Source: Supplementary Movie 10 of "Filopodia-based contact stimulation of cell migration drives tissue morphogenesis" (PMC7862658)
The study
The authors remove testes from Drosophila pupae about 33 h after puparium formation, keep them in organ culture and film young muscle cells (nascent myotubes) as they move as a sheet over the testis surface. They use genetic, drug and laser perturbations to ask what controls this movement.

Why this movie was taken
It is a laser ablation experiment. A yellow asterisk in the first frame marks the cell to be ablated. Myotubes express FAT-EGFP (grey), a focal adhesion targeting reporter that labels cell-matrix adhesions; it also gives a diffuse signal in the cell bodies. No other perturbation is mentioned. There is a single panel. The printed clock runs from 0 to 128 min, about 2 min per frame. The exact time of ablation is not stated. A scale bar is drawn but its length is not given for the movie. The last frame has a black band on the left where there is no image.

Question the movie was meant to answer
What happens to neighbouring myotubes and their cell-matrix adhesions when one cell in the sheet is ablated?

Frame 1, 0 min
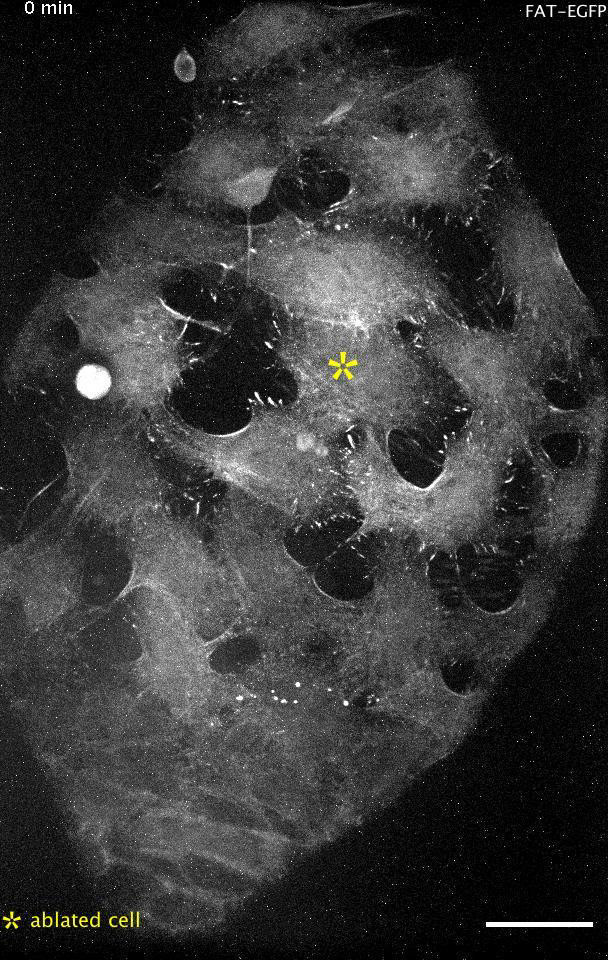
The myotubes form a thin, gappy sheet over the pupal testis, which they will later wrap as its muscle coat. In normal development, they spread over the testis from its junction with the seminal vesicle toward its tip, and Cadherin-N holds neighbours together (PMC5769643); they grip the underlying matrix through integrin-based adhesions. FAT-EGFP reports the matrix grip: bright streaks are adhesions, and the diffuse haze shows the cell bodies.

The sheet is still joined here, and the marked cell looks intact, with no visible sign of damage. It lies between several neighbours and borders a large opening. Short, elongated adhesions cluster where cells face such openings, many of them pointing into the gap, as expected if protrusions there are anchoring and pulling. Other gap edges are smooth, inward-curving arcs with few streaks, probably held under tension by actomyosin; actin is not labelled here, but it lines similar arcs in another movie of this study. Thin processes still bridge some gaps, linking separated cells. Toward the narrow end of the testis, the covering is more continuous and streaks are scarcer, so this end is probably the base, behind the advancing front.

Removing one cell will take away its neighbours' contacts and any pull it exerts on them, and create free edge. The test is whether they recoil, retract or build new adhesions and advance into the space; one still frame cannot show which way they are moving.

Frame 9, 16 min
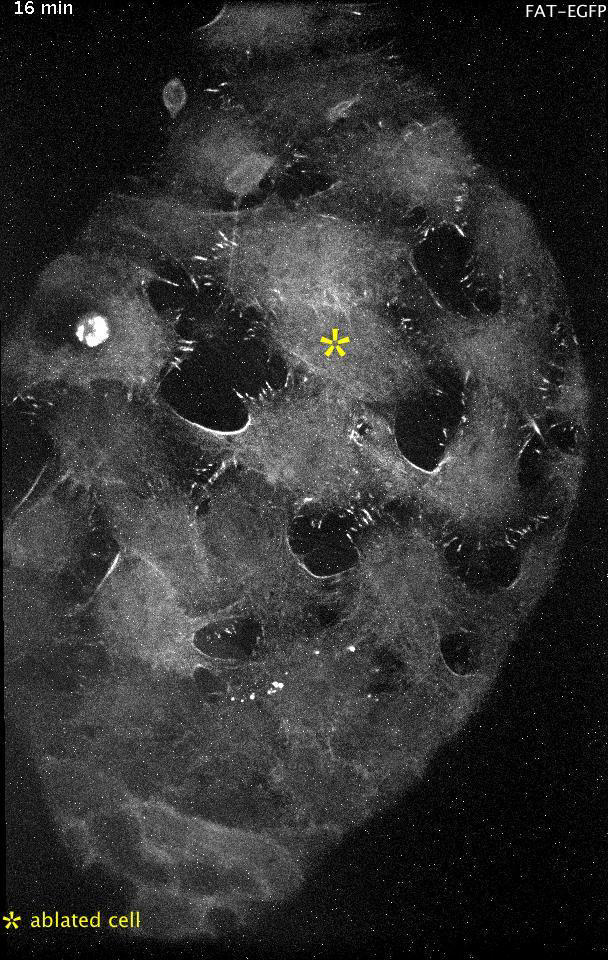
The sheet is remodelling its gaps, but the marked cell is still in place and continuous with its neighbours. This interval therefore looks like a pre-ablation baseline, or at least shows no visible effect of the laser yet.

Within about the first 6 min, myotubes give up some of their thin bridges: the process reaching into the large opening withdraws, and the strand dividing a pair of gaps nearer the narrow end is lost, so the two merge into one. The merged gap has a smooth arc on one side and clustered adhesions on the other. Elsewhere, cells cover matrix: an adhesion-lined gap toward the opposite end becomes smaller, while the opening on the marked cell's far side enlarges.

Adhesion streaks change position and number from frame to frame, consistent with ongoing assembly and disassembly at protrusive edges. The large opening's smooth arc persists, fitting a contractile cable, though that remains inferred. Neighbour responses must be judged against this ongoing remodelling.

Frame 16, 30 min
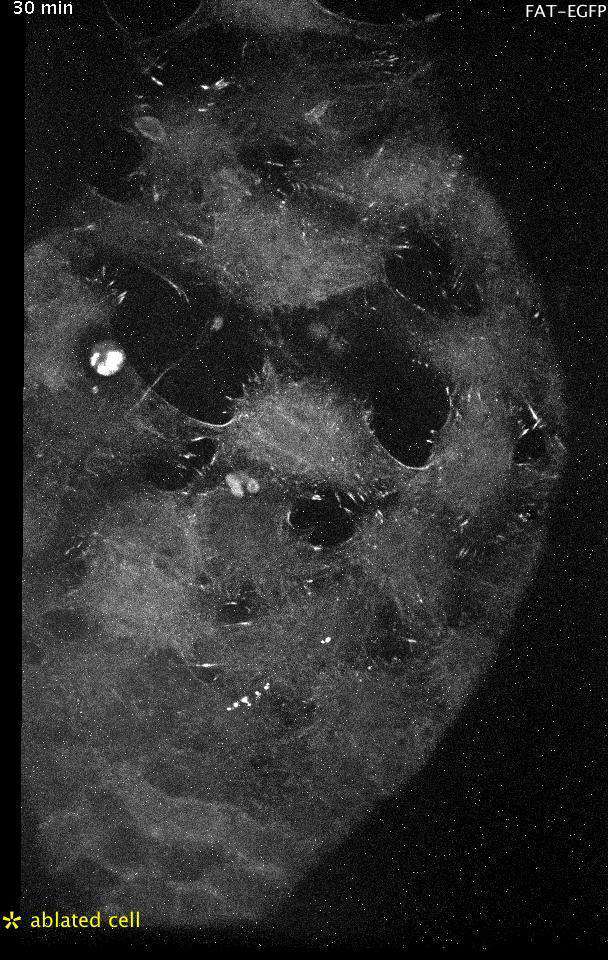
The marked myotube is removed between 28 and 30 min, which extends the intact baseline to 28 min. Its body disappears in one step, leaving a few faint rounded remnants, and the openings on its two sides join into one large gap. The neighbours on either side survive as separate cells with newly exposed edges. Neither collapses away, so matrix adhesions probably hold them in place, although some recoil could be hidden. The neighbour toward the narrow end carries short spikes where it faces the large opening, but a row of adhesions already lined that edge throughout the baseline, so these are at least partly older structures rather than a response. Its newly exposed border bears only a fine fringe, possibly early protrusions or remnants of torn contacts, and the opposite neighbour's border is fairly smooth; advance is not yet visible.

Before ablation, the large opening was already widening as thin, adhesion-bearing cell material withdrew, leaving a fine strand. That loss is not a response to the laser.

Several distant gaps also shrink or fade at the same step, and cells far from the wound shift farther than in the preceding steps and in different directions. A longer pause or a focus shift may therefore have accompanied ablation, and the dimmer smooth arc cannot safely be read as lost tension.

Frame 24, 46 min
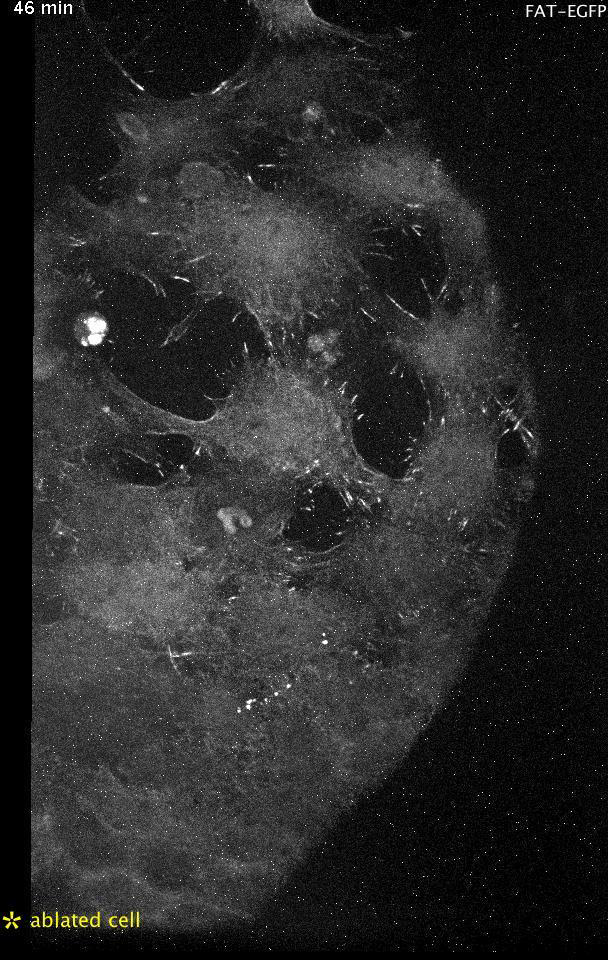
The surviving myotubes respond by advancing into the space left by the ablated cell rather than retracting. Within the first 6 min, the neighbour on the side away from the narrow end changes its fairly smooth exposed border into a spiky one, and the neighbour opposite extends its early spikes, now more likely protrusions than torn remnants. By 38–40 min their processes meet or nearly meet, dividing the joined gap in two again; by 46 min this bridge is broader, leaving the cell remnants beside it.

FAT-EGFP streaks appear along both advancing edges, mostly pointing into the open space, so new matrix adhesions probably stabilise the protrusions and give them traction. Loss of contact may have freed these edges to protrude, but whether cadherin junctions have re-formed is not visible.

Elsewhere, the fine strand across the large opening detaches at one end around 40 min and shortens toward the advancing neighbour, while the smooth arc opposite persists. Gap filling is therefore local, not a general closure of all openings.

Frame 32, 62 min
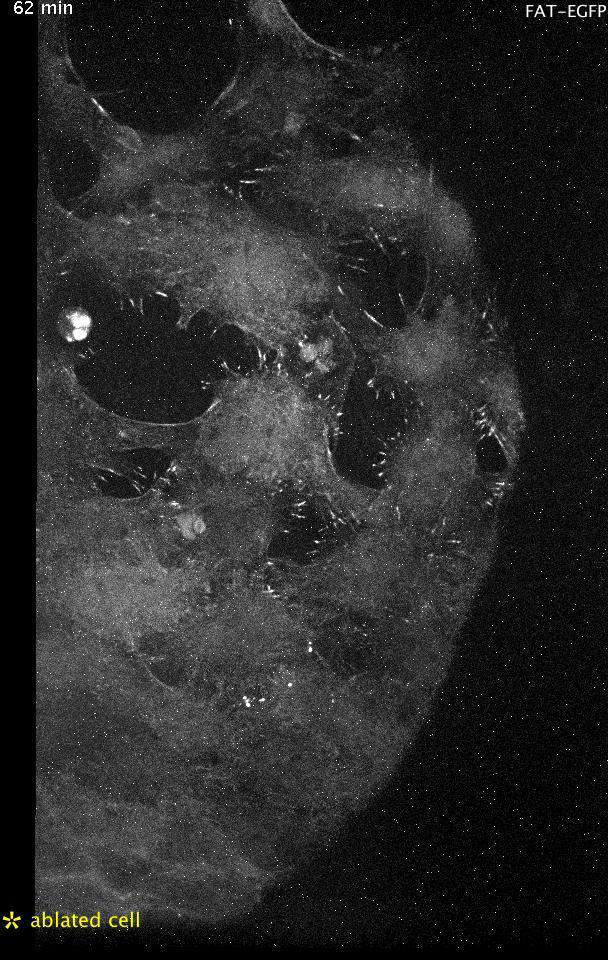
The neighbours hold the space they reclaimed but have not sealed it into continuous sheet. Their bridge persists through 62 min, with short adhesions concentrated where their edges face each other. Small openings reappear in that zone around 56–62 min, so the broad overlap seen earlier was not stable closure. The cells are probably still exchanging protrusions and replacing adhesions, and cadherin contact remains unproven.

On the other side of the cell remnants, a fine, continuous border becomes visible from about 54 min. It links the two neighbours and encloses the remnants beneath or behind a thin, dim region. This side of the adjoining gap thus changes from spiky to smoother, while the myotube opposite still presents adhesions to the gap; a thinly stretched cell margin with a tensioned rim would fit, though neither actin nor myosin is shown.

The fine strand in the large opening shortens to a stub and merges with the neighbour's edge by 62 min. That opening's smooth arc persists, and a gap at the end away from the narrow end widens, so closure remains local.

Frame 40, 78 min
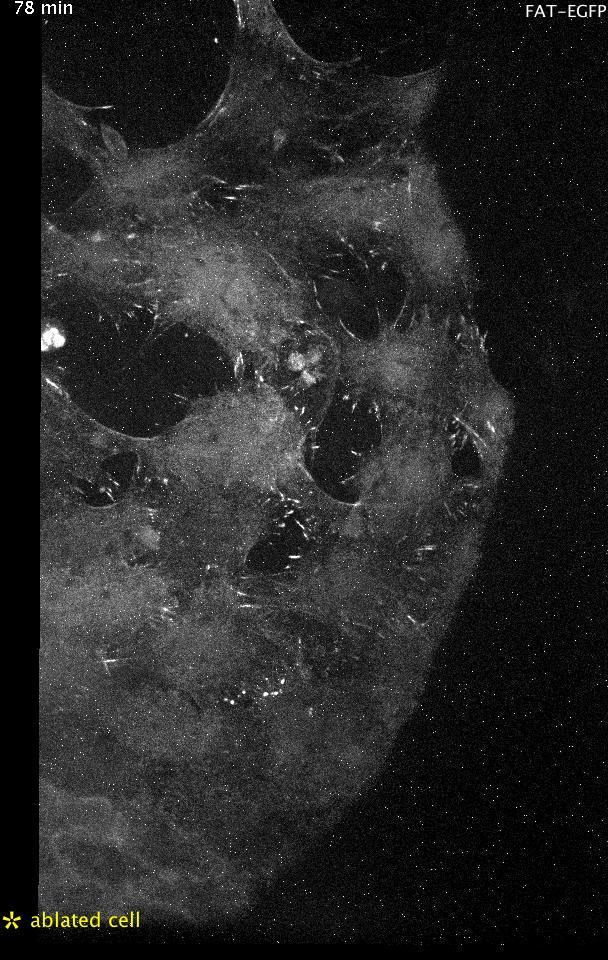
The myotubes on either side of the wound consolidate their grip on the reclaimed space and then widen the bridge across it. Between about 64 and 70 min, the many short adhesions where they face each other give way to fewer, longer FAT-EGFP streaks. From about 72 to 78 min, streaks from the neighbour away from the narrow end gather into a second long adhesion that reaches across the cleft between the cells. The bridge's border on the large opening thereby moves outward, lying about a fifth farther from the cell remnants than at 62 min. A small opening remains between the two streaks, so the bridge is not yet continuous sheet.

Along the large opening, the neighbour toward the narrow end loses many of its small spikes but puts out one thin, adhesion-bearing process at about 72–74 min, while the neighbour opposite forms a smooth, inward-curving arc. Protrusion and smoothing thus proceed side by side. Longer adhesions are maturing, but length is a poor gauge of pull: in cultured cells adhesions grow at the same rate when tension falls by 75% (PMC3726642).

The remnants stay enclosed by the fine border, with adhesions scattered around them, although the thin cover there dims.

Away from the wound, the gap flanking the neighbour away from the narrow end shrinks until about 68 min, while the one just beyond the other neighbour changes little, so gap filling remains local.

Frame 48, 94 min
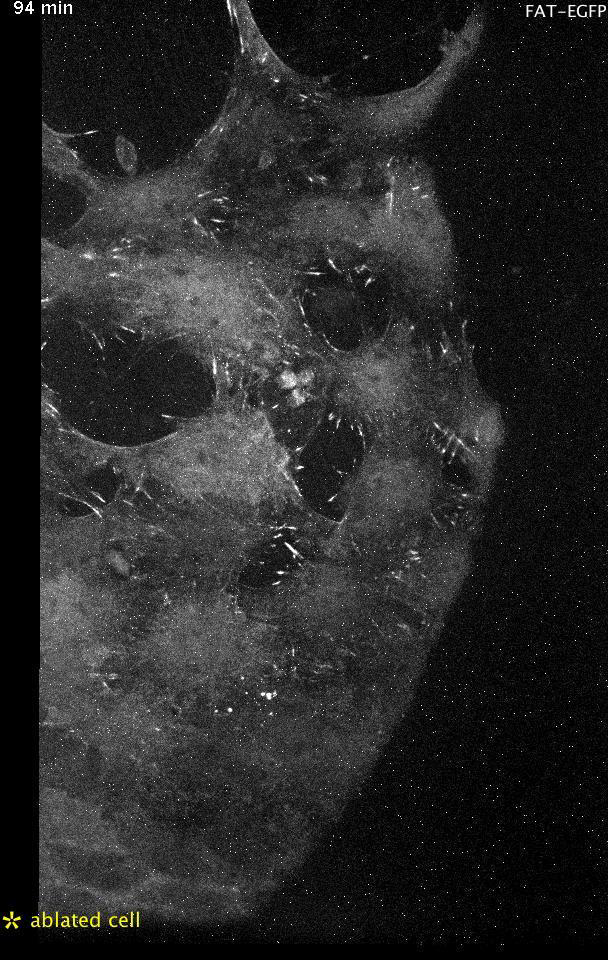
The myotubes beside the wound go on reinforcing and widening their bridge. From about 84 min, the few streaks at the bridge give way to a row of longer, roughly parallel FAT-EGFP adhesions spanning the former cell's place. By 94 min, the bridge is modestly broader again, with more diffuse cell-body signal in it and a long adhesion along its edge. Aligned, elongated adhesions suggest that the cells pull along a shared axis while gripping new matrix, though force and cadherin contact remain unmeasured.

The neighbour toward the narrow end keeps its thin process in the large opening, and a strong adhesion builds at it from about 82 min. Between this process and the bridge the cell's edge becomes a smooth arc, and the opening's lower arc also stays smooth, so the grip may serve as an anchor for taut edges. On its other side, adhesions line the adjoining gap, which narrows by about 15% as the fine border around the remnants becomes harder to trace.

Away from the wound, the gap just beyond this neighbour partly fills beneath long streaks, and the gap at the testis margin begins to fill. Closure near the wound thus resembles ordinary gap filling elsewhere: adhesion-rich edges advance, while smooth arcs mostly hold.

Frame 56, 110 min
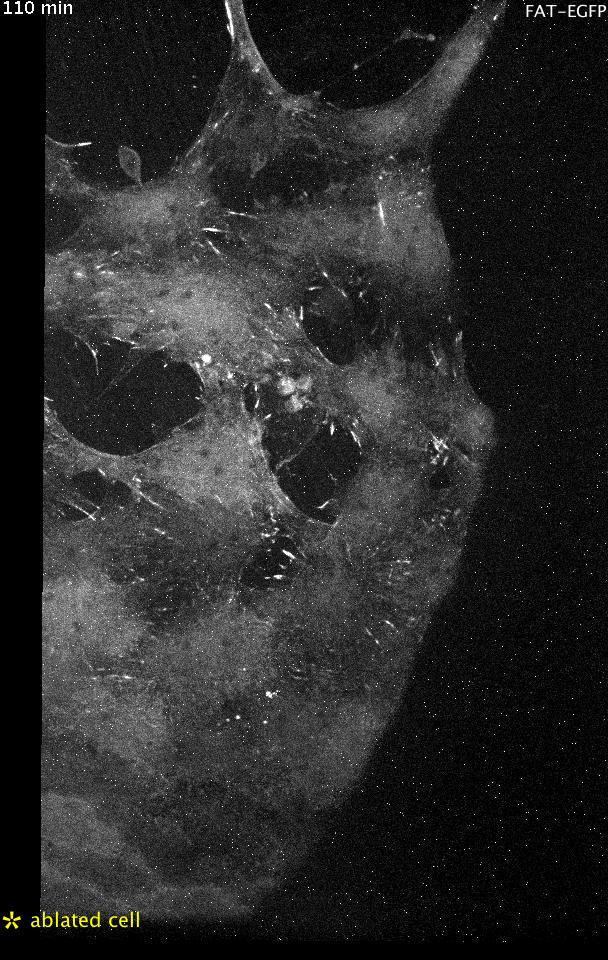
The myotubes on either side of the wound turn their adhesion-spanned bridge into broader, more continuous cell cover, their closest approach yet to sealing the ablated cell's place. At 96–100 min, strands with FAT-EGFP streaks cross it with small openings between them. From about 102–104 min, diffuse cell-body signal fills most of these spaces, and the row of long adhesions breaks up into fewer, shorter ones. Matrix grips probably turn over as the cells meet and lose free edge, though new cadherin contacts remain unproven.

Closure is still incomplete: a small rounded opening persists between the bridge and the cell remnants. Facing the large opening, the neighbour toward the narrow end withdraws its spike by 110 min, leaving a smoother arc, consistent with a contractile rim taking over from protrusion.

On the remnants' other side, this neighbour's dense edge pulls back slightly and the adjoining gap widens. The fine border becomes clear again as a strand reaching toward that edge, so the earlier narrowing did not last.

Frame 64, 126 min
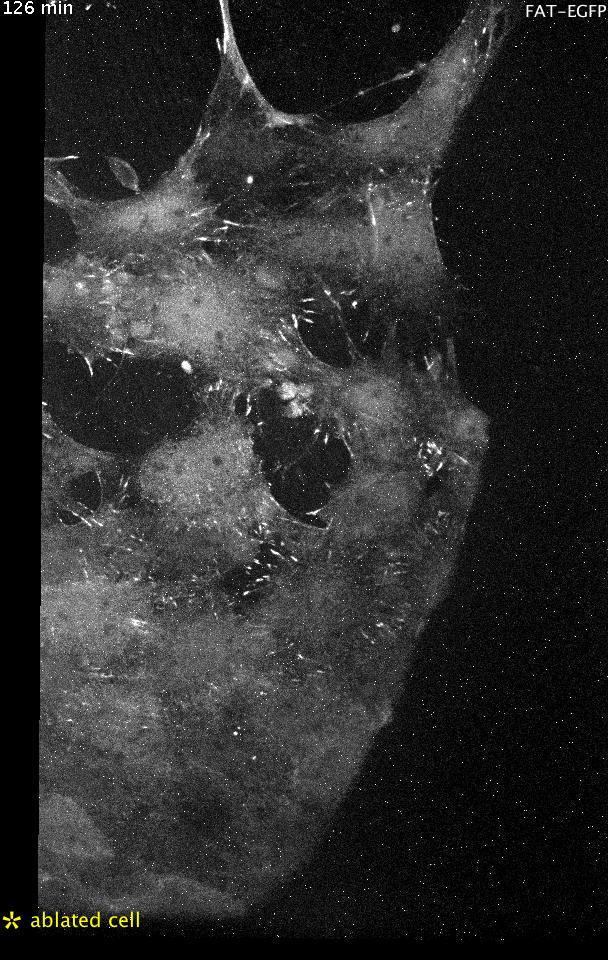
The neighbours carry their bridge to its broadest at about 116–118 min and then give part of it up, so the ablated cell's place is not sealed at 126 min. At its peak, the bridge's border on the large opening lies about twice as far from the cell remnants as when the bridge was new. From about 120 min, that border loses its sharpness and the cell cover dims, leaving short FAT-EGFP streaks across the bridge. The small opening beside the remnants persists throughout, flanked by adhesions, so local matrix grip does not by itself complete the sheet.

The neighbour toward the narrow end changes at the same time. Its smooth, concave edge along the large opening turns rougher around 118–120 min and becomes diffuse and rounded by 126 min, while its side extension beneath that opening dims. The contractile rim I inferred at 110 min did not last; the cell has probably relaxed or released that edge and drawn its extension in. Part of the smooth arc nearby and the streaks by the remnants stay sharp, so field-wide focus loss is unlikely, but local lifting of the cell could contribute.

Near the remnants, the thin cover is now as dark as an open gap and its border breaks into threads, suggesting that it has withdrawn. Meanwhile, the gap on this neighbour's narrow-end side largely fills beneath aligned adhesions. Cover is thus being redistributed: one gap closes while others remain open.

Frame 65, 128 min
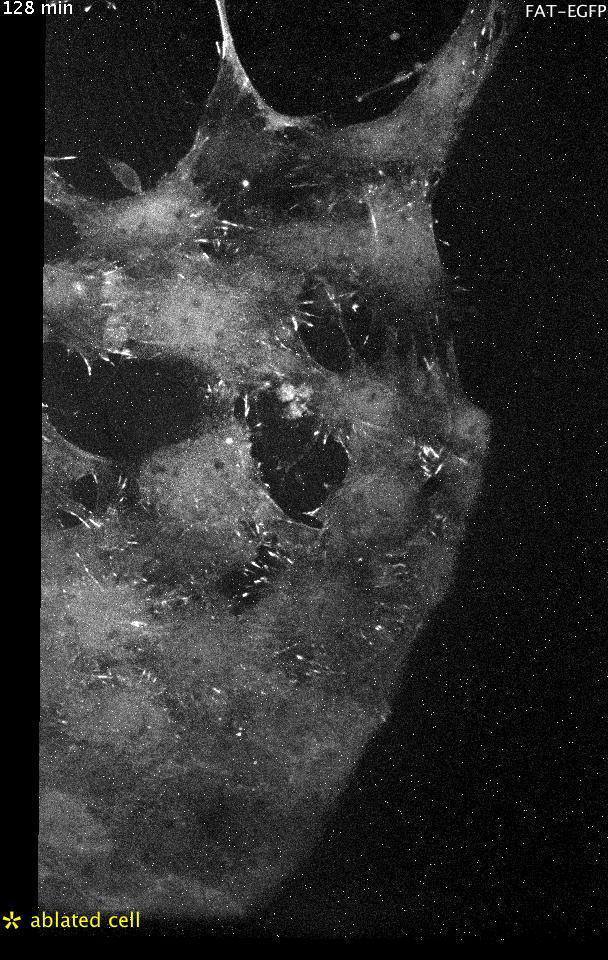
The sheet keeps its layout in these last two minutes, while the bridge cover goes on thinning slightly, so the myotubes end the movie anchored around the wound but not resealed, nearly 100 min after ablation. The narrow bridge still joins the two neighbours across the former cell's place, but it is dimmer than at its broadest. The FAT-EGFP streak beside the small opening persists and is perhaps slightly longer, so matrix grip is maintained there even though the opening remains. The remnants have not been cleared, and only faint threads remain where thin cover once lay near them.

The neighbour toward the narrow end keeps its rounded, diffuse edge, so its loss of the smooth arc was not a single-frame fluctuation.

Overall, loss of one cell neither collapses this sheet nor triggers complete closure. Neighbours protrude into the freed space and build adhesions there, probably because lost contact frees their edges: in neural crest cells, N-cadherin contacts dismantle nearby matrix adhesions, which return when cells separate (PMC5988567). Contraction and adhesion turnover may then keep reopening ground. Without actin, myosin or cadherin labels, that mechanism remains inferred.

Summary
Nascent myotubes cover the pupal testis as a gappy sheet, gripping matrix through adhesions reported by FAT-EGFP. Gaps were already opening, merging and filling before ablation (0–28 min). The marked cell disappeared between 28 and 30 min, leaving rounded remnants and joining the openings beside it. Neighbours did not collapse. Within about 6 min their exposed edges became spiky, and by 38–40 min their processes met or nearly met, forming a bridge lined with adhesions that broadened by 46 min. Small openings returned by 56–62 min. The bridge then matured and widened for nearly an hour: fewer, longer adhesions by 70 min, a second long adhesion across the cleft by 78 min, a row of aligned adhesions by 94 min, and continuous cover over most of it by 110 min. It was broadest at about 116–118 min, then dimmed and lost its sharp border by 126–128 min, with a small opening still beside the remnants. Thin cover on the remnants' other side faded over the same period. Protrusion and adhesion probably advance edges while contraction and adhesion turnover give ground back, but actin, myosin and cadherins were not labelled. Several gaps toward the narrow end, probably the base, filled meanwhile.

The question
When one cell is ablated, its neighbours survive, protrude into the freed space and build adhesions there, many pointing into the gap. They bridge the space within about 10 min but do not seal it by 128 min. The key frames are 28 to 30 min (loss), 30 to 46 min (advance and bridging), 78 and 94 min (adhesion lengthening and alignment) and 110 to 128 min (broadest cover, then partial loss). The movie answers partly. The early advance is clear, but it is one ablation amid ongoing gap remodelling, with a possible focus shift at the cut, and some adhesions facing the large opening predate it. It cannot show whether lost contact, available space or damage signals triggered the response, and adhesion lifetimes were not measured. Lost contact is plausible, because N-cadherin contacts dismantle nearby matrix adhesions in neural crest cells (PMC5988567).

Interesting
1. Smooth and spiky edges interconvert: the narrow-end neighbour loses its small spikes along the large opening by 78 min, keeps one adhesion-bearing process until about 108 min, shows a smooth arc at 110 min, then loses it by 118–126 min. Edges may switch between contractile cables and adhesive protrusions. The switching is fairly certain, its cause is not. Image actin and myosin with FAT-EGFP, and cut arcs to measure recoil.

2. Gaps nearer the narrow end mostly fill, while those at the opposite end widen into broad arcs with stretched strands by 78–128 min. The sheet may be shifting cover as it moves, rather than gaining area. Confidence is moderate to low, because the field drifts and focus may change. Track nuclei and cell outlines in three dimensions.

3. The remnants persist for nearly 100 min, with the small opening beside them. Debris could hinder resealing, or clearance could simply be slow. Confidence is high for persistence, low for hindrance. Compare ablations that leave different amounts of debris, and label phagocytic receptors.

